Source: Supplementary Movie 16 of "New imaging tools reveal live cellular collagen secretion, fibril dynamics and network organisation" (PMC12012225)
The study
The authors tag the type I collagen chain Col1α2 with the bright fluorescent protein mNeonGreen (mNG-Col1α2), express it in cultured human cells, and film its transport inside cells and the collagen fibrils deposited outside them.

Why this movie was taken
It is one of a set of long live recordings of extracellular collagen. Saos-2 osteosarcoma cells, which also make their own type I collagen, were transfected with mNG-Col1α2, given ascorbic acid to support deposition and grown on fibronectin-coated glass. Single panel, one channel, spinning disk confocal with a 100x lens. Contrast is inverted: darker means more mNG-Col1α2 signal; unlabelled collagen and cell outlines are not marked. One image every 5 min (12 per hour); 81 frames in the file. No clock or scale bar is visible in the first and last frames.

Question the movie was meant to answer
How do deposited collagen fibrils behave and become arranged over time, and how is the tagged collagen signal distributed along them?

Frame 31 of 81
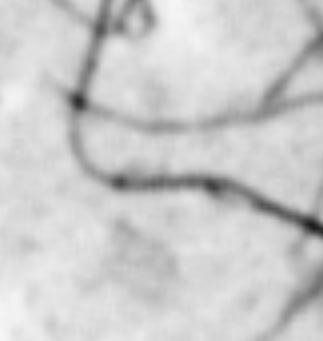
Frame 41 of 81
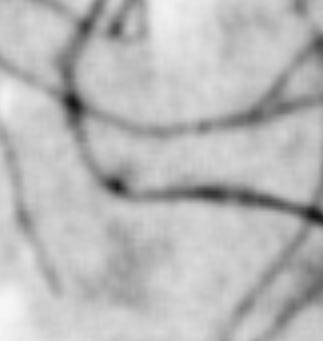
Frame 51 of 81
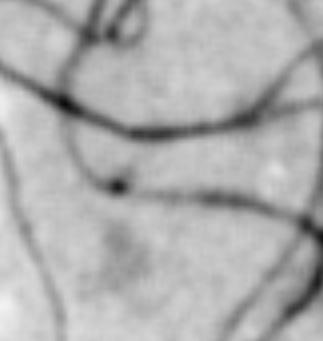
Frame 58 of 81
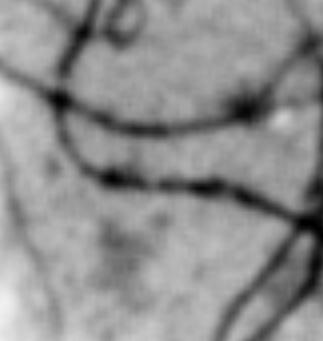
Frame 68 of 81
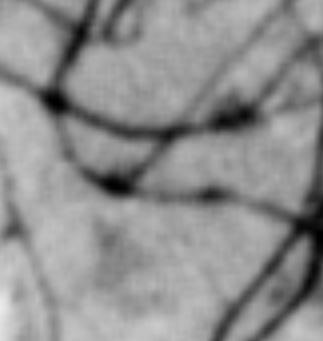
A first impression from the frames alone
The elbow spot carries a recurring side stub toward the later bridge long before the bridge arrives. Seen: besides being dense from about frame 29, the elbow spot repeatedly shows a fuzzy projection on its inner side (faint at 31, broad at 39, faint at 41 and 51, clear at 53, a blob at 65). The bridge joins from that side at 68. The notes record the early spot but not this directional stub. Inference: the spot may be a branch point with a short strand already attached, a growth or docking site, or the near end of a bridge that was mostly out of focus. The last option would turn the apparent tip-first extension of the bridge into a tilt of an existing fibril.

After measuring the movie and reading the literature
Brief side tuft on a collagen fibril's bend
A bright spot at the bend of one collagen fibril shows a short fuzzy tuft on its inner side in about 6 of 29 frames before another fibril arrives there, but the tuft comes and goes and was not shown to point at or guide the newcomer.

This fibril bends sharply, and a bright spot of tagged collagen sits on the bend long before a thinner fibril crosses there. The lead says the spot also carries a short projection aimed at that later fibril.

The tests that would decide what it is, rapid z-stacks and a second label, are impossible here: one plane, one channel, one bend. What follows concerns only this case.

A tuft is seen on the inner side of the bend, clearest in frames 39-40, 53 and 65. A peak separate from both fibril arms is found in 6 of 29 frames between 38 and 66, against 1 of 232 tests along the straight part of the fibril and 0 of 29 on the outer side. The control lacks a matching bend, and the peaks are shallow: only 4 frames survive a modest prominence cut and 1 a stricter one. The first such frame, 39, precedes the crossing at 68 by 145 min.

The tuft is not steady. No separate peak exists in frames 28-34, it vanishes at 42, 48, 55 and 62, and successive frames are uncorrelated. Its direction ranges over 42-84 deg. The bridge lies at 40-46 deg until frame 78 and at 51-63 deg afterwards, so alignment is neither shown nor excluded.

The most interesting option, that the stub is the near end of a bridge hidden out of focus, is disfavoured. Ridge contrast in the gap is -4 to 11 in frames 39-66 and 24-46 from 68. The visible tip travels from the upper right toward the spot through frames 64-68, then beyond, instead of lengthening from the stub. Uneven advance and a diffuse patch already below the bend keep a deeply out-of-focus fibril possible.

A plainer account is inferred. At frames 35-38 the fibril is kinked and relaxes; loose-looking material shows first on the outer side, and the inner tuft follows. A loose bit at the bend, changing appearance, is my best guess, but the tuft does not track a focus proxy. Blur at a jittering bend or passing puncta remain rivals; MOESM19 shows a one-frame side blob.

The source paper features this spot and crossing in Fig. 8, says maxima can precede crossing, and offers a faint unresolved fibril as an alternative. It prints the tuft unmarked. What remains new is a small, intermittent detail at a single bend.

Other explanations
(1) Blur and changing shape of a bright, bent, jittering spot: about 27%. For: shallow peaks, no frame-to-frame memory, tuft only a few raw pixels long. Against: 6 of 29 against 1 of 232 elsewhere on the fibril.
(2) Puncta or carriers passing over the bend: about 10%. For: MOESM19 has a one-frame side blob with mobile puncta around. Against: repeats at the same side in consecutive frames.
(3) True branch or docking site guiding the bridge: about 10%. For: right side, later bridge reaches the spot, late bridge angles of 51-63 deg overlap the stub. Against: intermittent, angles 42-84 deg, no growth toward the bridge, n of 1.
(4) Near end of a bridge already present out of focus and later tilting in: about 8%. For: source legend allows a faint unresolved fibril; the tip advances unevenly; a diffuse patch already lies below the bend where the bridge continues after 69. Against: in the gap, ridge contrast is -4 to 11 in frames 39-66, 18 at 67 and 24-46 in 68-81, with no line in averaged profiles. Visible signal comes from the far side in order: tip about (215,75) at 64, (198,103) at 65, (193,118) at 66, (150,160) at 67, elbow at 68, beyond at 69-70. A fibril well outside the focal plane is not excluded.

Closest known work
Nearest: PMC12012225 (source; opened). Same spot, same crossing, same pre-existing-fibril caveat. Left as new: only the intermittent, unmarked side tuft at one bend. It also cites one short collagen branch seen by Silverman and colleagues (that paper not opened).
PMC12595305 (opened at keyword passages): Dendra2-tagged collagen; looped fibrils pulled by migrating cells and puncta close to fibrils; no pre-crossing spot or stub in the passages read.
PMC6759523 (opened at keyword passages): cell-generated forces move GFP-collagen fibrils; no stub there.
PMC6080847 (opened at keyword passages): zebrafish GFP-collagen lattice; no node or stub there.
PMC2887488 (search listing only): fractured fibril ends nucleate tip growth in vitro; an analogy only.

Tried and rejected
Hidden in-plane bridge: not found in frames 39-66 by a measure that finds it from 68. Focus and position as drivers of the tuft: no correlation. Generic fuzz: rejected by the straight-fibril control, though a matched bend was not available. Two kymograph paths missed the bridge above the strand; those values were discarded and ridge images used. Spectral check of upsampling was inconclusive. Scale bars of Fig. 8A and 8B disagree for the same features, so no speed in micrometres is claimed.

